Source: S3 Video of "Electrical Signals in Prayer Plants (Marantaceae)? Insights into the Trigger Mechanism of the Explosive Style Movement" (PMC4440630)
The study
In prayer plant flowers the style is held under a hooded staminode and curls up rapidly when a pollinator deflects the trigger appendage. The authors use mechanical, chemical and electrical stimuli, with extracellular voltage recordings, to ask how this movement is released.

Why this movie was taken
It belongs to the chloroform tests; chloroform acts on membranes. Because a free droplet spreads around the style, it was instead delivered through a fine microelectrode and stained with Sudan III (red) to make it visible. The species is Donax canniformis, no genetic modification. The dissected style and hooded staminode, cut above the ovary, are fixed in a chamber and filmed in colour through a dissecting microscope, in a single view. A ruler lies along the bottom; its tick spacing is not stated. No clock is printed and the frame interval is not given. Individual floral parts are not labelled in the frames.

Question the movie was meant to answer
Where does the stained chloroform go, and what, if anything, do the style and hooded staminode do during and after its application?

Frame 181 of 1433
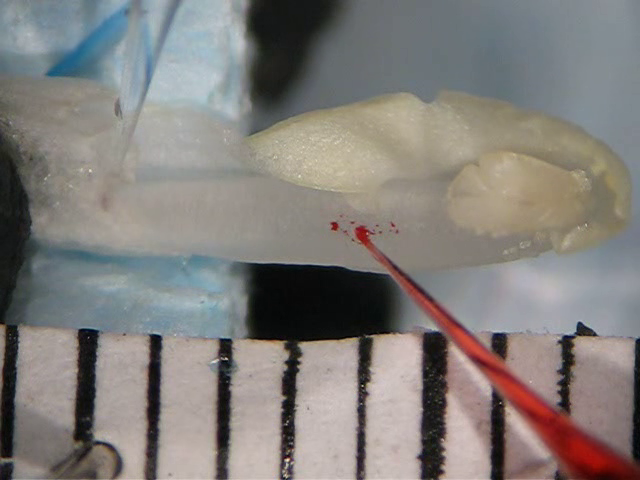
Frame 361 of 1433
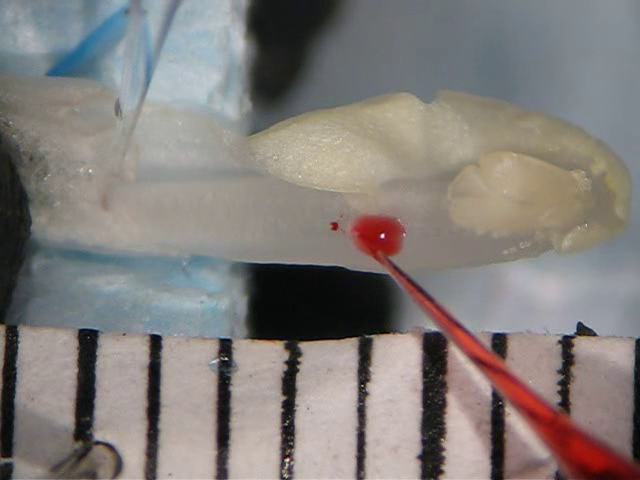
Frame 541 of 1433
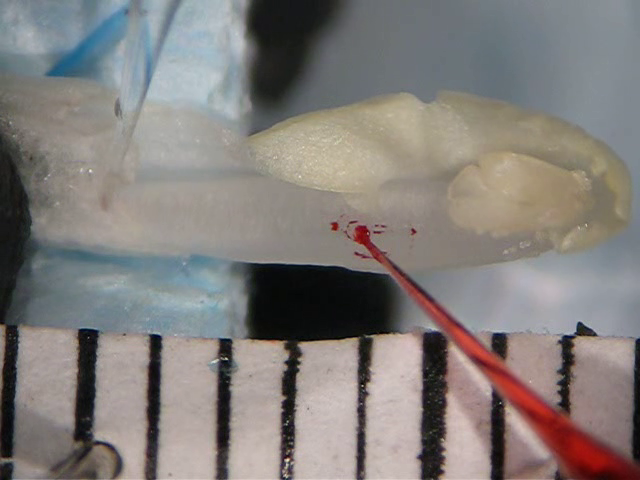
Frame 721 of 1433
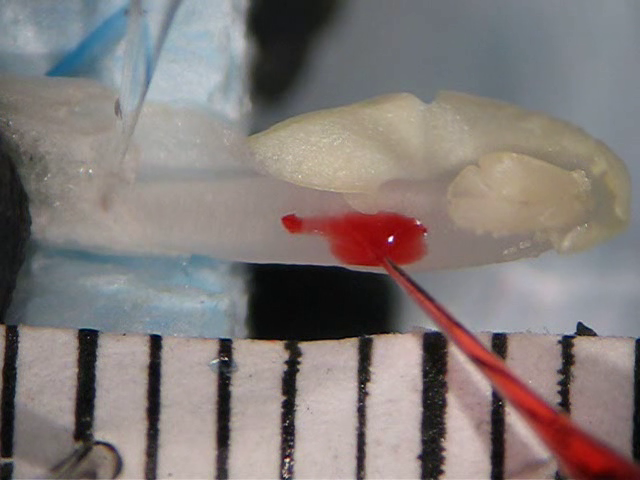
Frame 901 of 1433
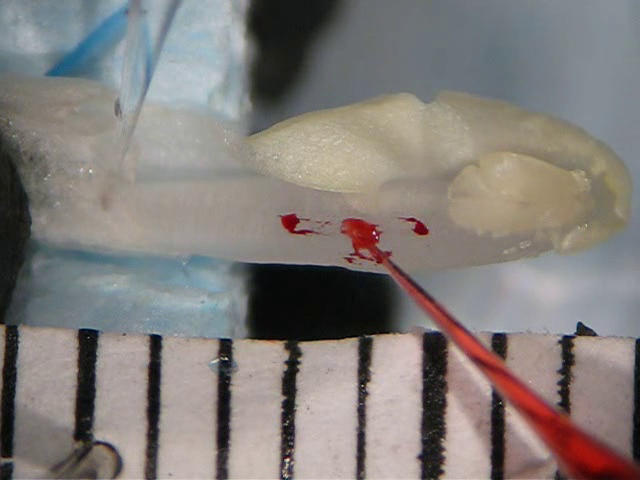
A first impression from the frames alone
Release follows the site of chloroform, not the visible amount or duration of exposure. Seen: three doses on the exposed style surface, the third the largest and wet for several hundred frames (about 559-947), are followed by no curl. A much smaller visible amount entering the flap and seam (stain first seen after about 1357) is followed by bending by 1369 and the full throw by 1372. Inference: the sensitive element is probably the contact that holds the style, or poorly cuticularised tissue inside the hood, and not the exposed style epidermis. The short lag also fits weakening or lubrication of a mechanical latch at least as well as slow turgor loss through membranes. Confounds are cumulative dose, puncture and a microelectrode lying at the same place.

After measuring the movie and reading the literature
Prayer plant style springs when fluid enters hood
In the one flower filmed, three drops of dyed chloroform on the outside of a prayer-plant style were not followed by movement, whereas a fourth that visibly seeped under the flap was followed almost at once by the style springing free, as the paper itself reports and explains.

A prayer-plant style is held under tension in a hooded staminode until the two separate. The first reader noticed that dyed chloroform outside the style did nothing, while faint stain entering the hood was followed by release. What this movie cannot test comes first: there is no inert liquid at the seam, no randomised dose order, no view of the hidden contact, and only one flower.

The sequence itself is real. Three surface doses (1492, 2392 and 5173 px) were followed by no release, 0 of 3; hood and anther stayed within about 0.35 px while they were wet. The one dose seen entering the seam was followed by release, 1 of 1. Stain appears under the flap at 1360 and along the seam at 1363; hood and anther region part at 1366 and further at 1369; the style has thrown by 1372.

Two measurements go against a clean contrast. The third drop reached the flap rim, and flap and seam reddened while it was present: +11.8 and +6.5, against +3.0 and +5.8 in distant controls. Maps show a diffuse halo rather than the discrete line of the fourth dose, so halo is likely, but slight ingress is not excluded. The visible stain also says nothing about volume hidden in the hood, so 'less chloroform' is not established.

The needle was partly controlled. It re-seated four times, shifting the organ about 2-7 px, with no release, 0 of 4, and was still within 0.17 px from 1345 to 1369. Ejection pressure remains possible.

The best explanation, about 75%, is that fluid entered the gap and mechanically freed the contact point. This cause is inferred, and leans on the authors' experiments: minute surface drops never released the style, 70% alcohol behaved alike, and narcotised styles still curl when the hood is removed. The reader's latch half is supported; sensitive tissue inside the hood is less likely but untested here. S2, in another species, shows release only long after a free drop at the basal plate, so speed is not general; no other movie compares sites.

The source paper already reports this contrast and explanation, citing this movie, and Fig 3B and 3E draw the two sites. All six figures were viewed. Only the S3 caption omits the final release. What remains new is the frame order and a partial touch control in one flower. The result is real but ordinary: already reported and explained.

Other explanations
1. Force at the flap: ejection pressure or needle deformation (about 13%). For: needle touches the basal plate, and stinging or lifting it can release the style. Against the needle: 0 of 4 re-seatings released, and it is still within 0.17 px at 1345-1369. Ejection pressure is not excluded.
2. Chemical or membrane action on tissue inside the hood (about 7%). For: stain enters there; droplets can give an electrical pre-peak; S2 is delayed. Against: motion begins within 3-9 frames of visible entry as a parting of two organs; narcosis alone does not release and 70% alcohol acts alike. Not tested here.
3. Cumulative or delayed effect of doses 1-3, including slight unseen ingress at dose 3 (about 5%). For: fixed order; dose-3 halo overlaps flap and seam. Against: about 420 still-attached frames after dose 3 faded, release timed to the fourth entry.
4. Splice, camera or stage jump: rejected, ruler fixed to 0.1 px.

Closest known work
PMC4440630 (opened) is nearest: same movie, same contrast, same conclusion. It differs in calling releasing drops 'large' and in giving no frame-level order. What is left as new is only that order and the partial needle control, in one flower.
PMC6309734 (opened as excerpts): cites the above for mechanical release and notes that alcohol often releases styles during fixation, citing 2008 and 2010 papers I did not open; it is histology and does not compare sites.

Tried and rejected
Seam redness without fixed controls: false positives at 1312-1342 from organ shift; replaced by a check. Phase correlation on the lobe jumped about 2 px between still frames; replaced by template matching. The needle-shaft box is unusable while a drop covers it (frames 388-835), as are 'dye_left' and hoodR. The claim that dose 3 certainly stayed out of the seam was dropped. No lag in seconds: no frame rate. Literature searches on wetting latches gave nothing relevant; Marantaceae searches returned the same two papers.

